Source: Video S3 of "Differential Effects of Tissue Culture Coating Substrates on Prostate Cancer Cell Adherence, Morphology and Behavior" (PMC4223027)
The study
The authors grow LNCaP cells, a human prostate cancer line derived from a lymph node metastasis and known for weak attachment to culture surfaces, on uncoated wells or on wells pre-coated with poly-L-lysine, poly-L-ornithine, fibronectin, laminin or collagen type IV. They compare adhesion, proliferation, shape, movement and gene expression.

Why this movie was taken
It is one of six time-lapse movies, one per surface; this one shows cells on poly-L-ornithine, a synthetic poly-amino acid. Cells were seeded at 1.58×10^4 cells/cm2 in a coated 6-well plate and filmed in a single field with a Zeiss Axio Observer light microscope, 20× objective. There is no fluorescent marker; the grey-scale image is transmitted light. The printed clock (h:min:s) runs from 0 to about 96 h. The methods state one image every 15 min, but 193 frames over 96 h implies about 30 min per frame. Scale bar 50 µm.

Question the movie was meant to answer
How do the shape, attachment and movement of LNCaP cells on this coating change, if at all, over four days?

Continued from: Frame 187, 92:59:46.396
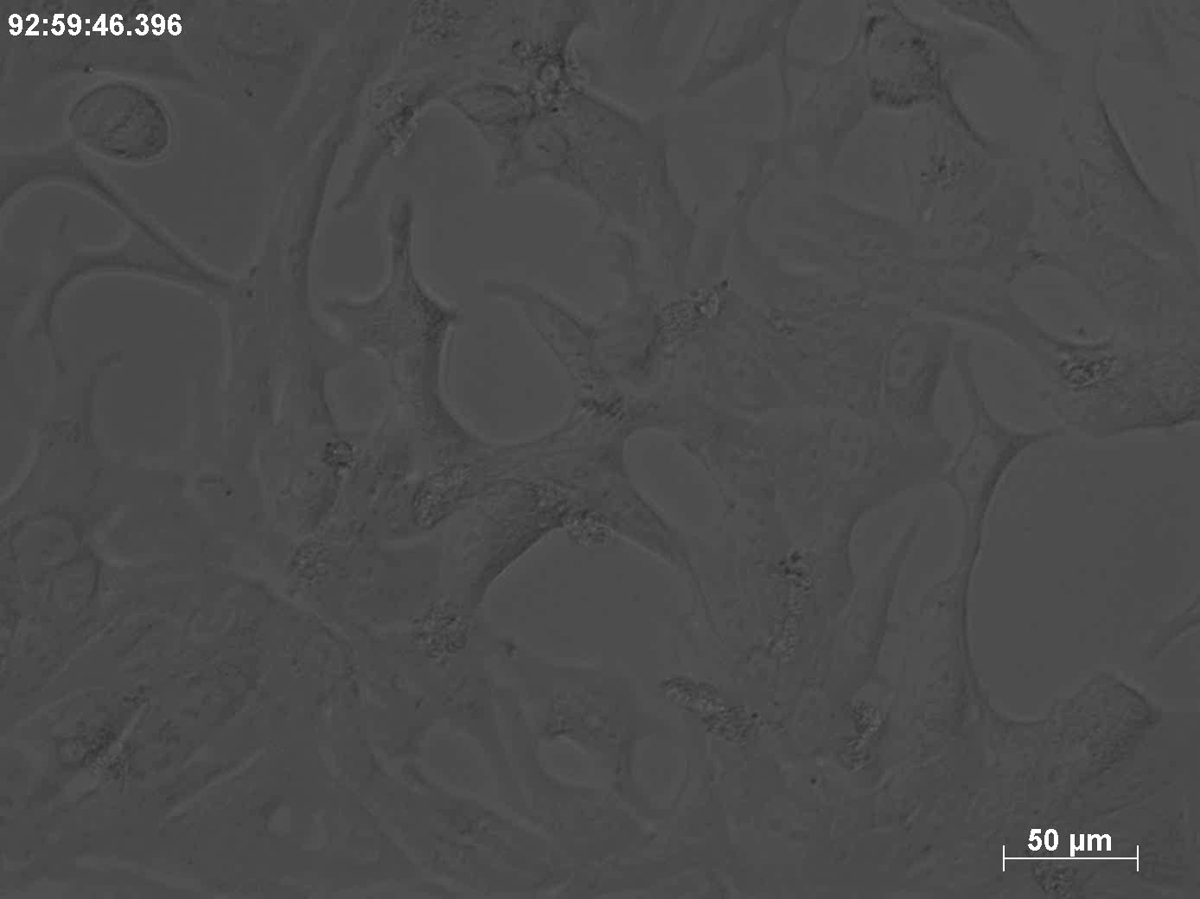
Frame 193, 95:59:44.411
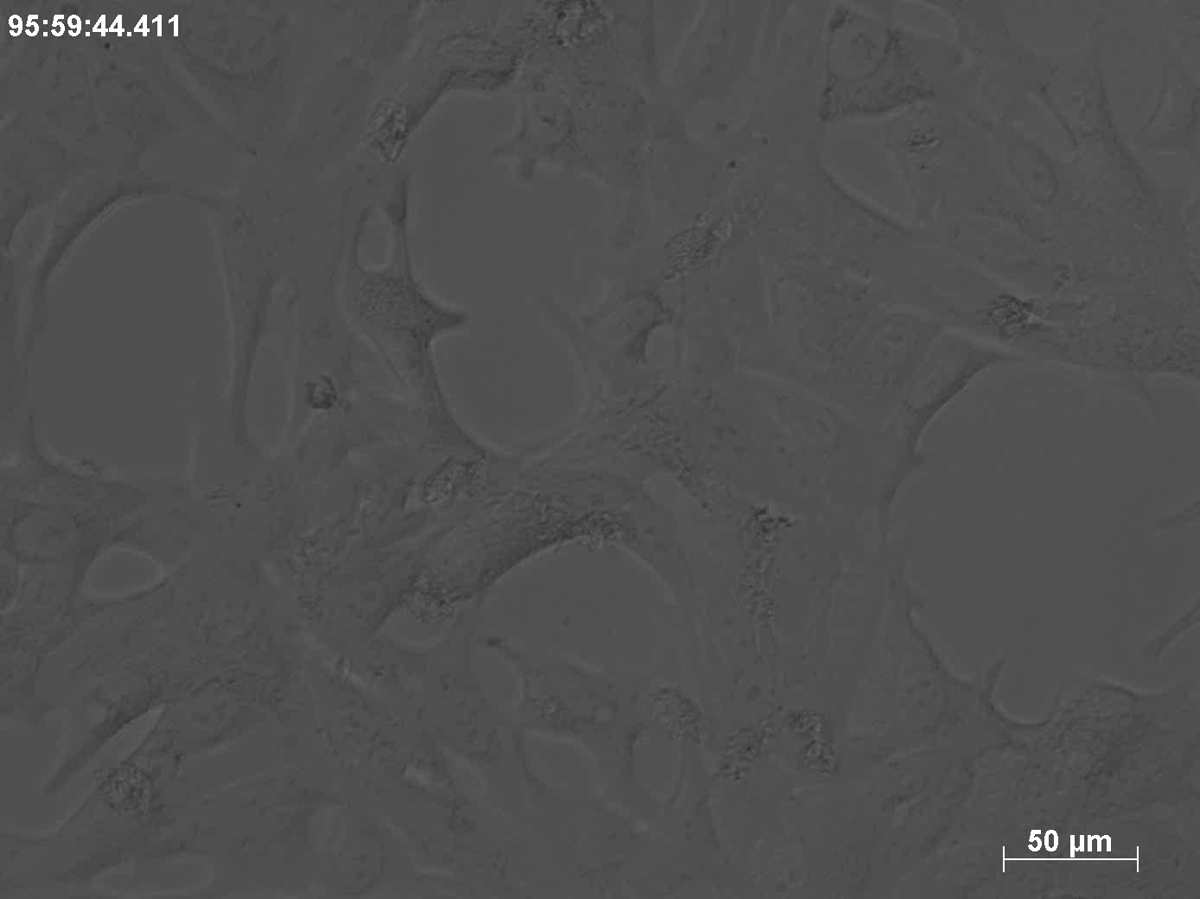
The LNCaP layer ends the four days still adherent and still remodelling, with spreading and contraction dominating in different places. At upper left, the round cell noted earlier is still spherical at 93:30 but replaced by two angular cells side by side at 94:00, so it had most likely divided, and cells cover most of the space around it by 96:00.

Just below, a cell withdraws its curved process, mostly between 94:30 and 95:00, leaving a smooth oval opening about 70 × 100 µm. In the upper centre, a thin process first lengthens by about 20 µm across the neck between two gaps, until 94:00, then retracts by roughly 40 µm and leaves them as one opening. At right, cells retreat another 30 µm or so, leaving pointed corners along a scalloped rim, probably residual anchors resisting actomyosin tension. Slits behind that rim close, so part of this is redistribution rather than loss.

On poly-L-ornithine, these cells therefore progress from captured spheres to spread, dividing, motile cells, but not to a stable, gap-free sheet. This movie alone cannot show how much the coating contributes.

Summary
LNCaP cells first need to be held by the surface, then to build adhesions strong enough for actin-driven protrusion to overcome cortical tension. Poly-L-ornithine probably provides the first step by charge; adsorbed serum proteins or secreted matrix may provide integrin ligands for the second. At 0 h the cells are spheres. By 6 h roughly half have tapered processes, and by 17 h most are spindles or multipolar cells joined in a loose network. Some of the slowest flatten only between 20 and 28 h. Division runs throughout, from 2–6 h to at least 91 h, and daughters of spread cells usually regain corners or elongate within about an hour. Individual processes attach and withdraw within half an hour, yet the network fills in by about 50 h. From then on, cover of the whole field stays roughly level while its openings move: the central gap closes by 66 h, a large tear forms by 80 h, and wide openings remain at 96 h. Presumed actomyosin contraction, mitotic rounding and cell death all open gaps; advancing cells and respreading daughters close them. Granular clumps of dead cells persist among the survivors.

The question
The movie answers the descriptive question largely, but not the coating's contribution by itself. Shape changes from spheres (0 h) to spindles and branched cells (17:30), then to a flat, nearly continuous but perforated layer (70 and 96 h). Attachment becomes extensive and is renewed after division, though tip withdrawal at 17:30 and the scalloped openings at 96 h show that it stays reversible and uneven. Movement is mainly extension, retraction and rearrangement of neighbours (33–34 h); without tracking, speed and persistence are unknown. Fading light makes late thin edges harder to judge. In the study's uncoated movie, by eye only about a fifth of cells are spread at 6 h and the field is more open at 46 h, yet those cells too end as a flat layer with smooth-rimmed holes. The coating may therefore speed early spreading rather than set the final form; one field per surface cannot prove this or measure adhesion strength.

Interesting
First, daughters' respreading seems to depend on whether the mother had spread. Daughters of spread cells (12, 32, 37, 64 h) regain adherent shapes within about an hour, whereas pairs from never-spread spheres at 2:30 and 15:00 stay round for roughly 12 and 6 h. The exception is one daughter of a sphere, tapered at 6:30. Elsewhere, adhesions and retraction fibres that persist through mitosis guide respreading (PMC7614879); conditioned matrix could also contribute. I am confident of the timing in the cells followed, not the cause. Fresh cells could be seeded on decellularised, conditioned coating, with paxillin imaged through mitosis.

Second, openings keep forming with smooth concave rims and pointed corners, most clearly at 80 and 96 h. At least one starts as a cell rounds to divide (52:30) and another grows when a bridging cell dies (78 h), so contractility may enlarge holes that other events begin. The recurrence is clear; the mechanism is only moderately likely. Low-dose blebbistatin, traction-force microscopy and E-cadherin blockade could separate tension, anchorage and junction strength.

Third, that bridging cell becomes a vacuolated sphere, swells from about 27 to 36 µm by 80 h, collapses by 81 h and leaves debris by 86 h. This suggests lytic death after vacuole fusion, unlike the blebbing, apoptosis-like deaths at 28, 61 and 66 h. Vacuoles alone do not doom a cell: an early vacuolated one spreads and divides at 31 h. Death is likely, its type uncertain. Propidium iodide, a caspase reporter and a lysosomal or macropinocytic marker could test it.

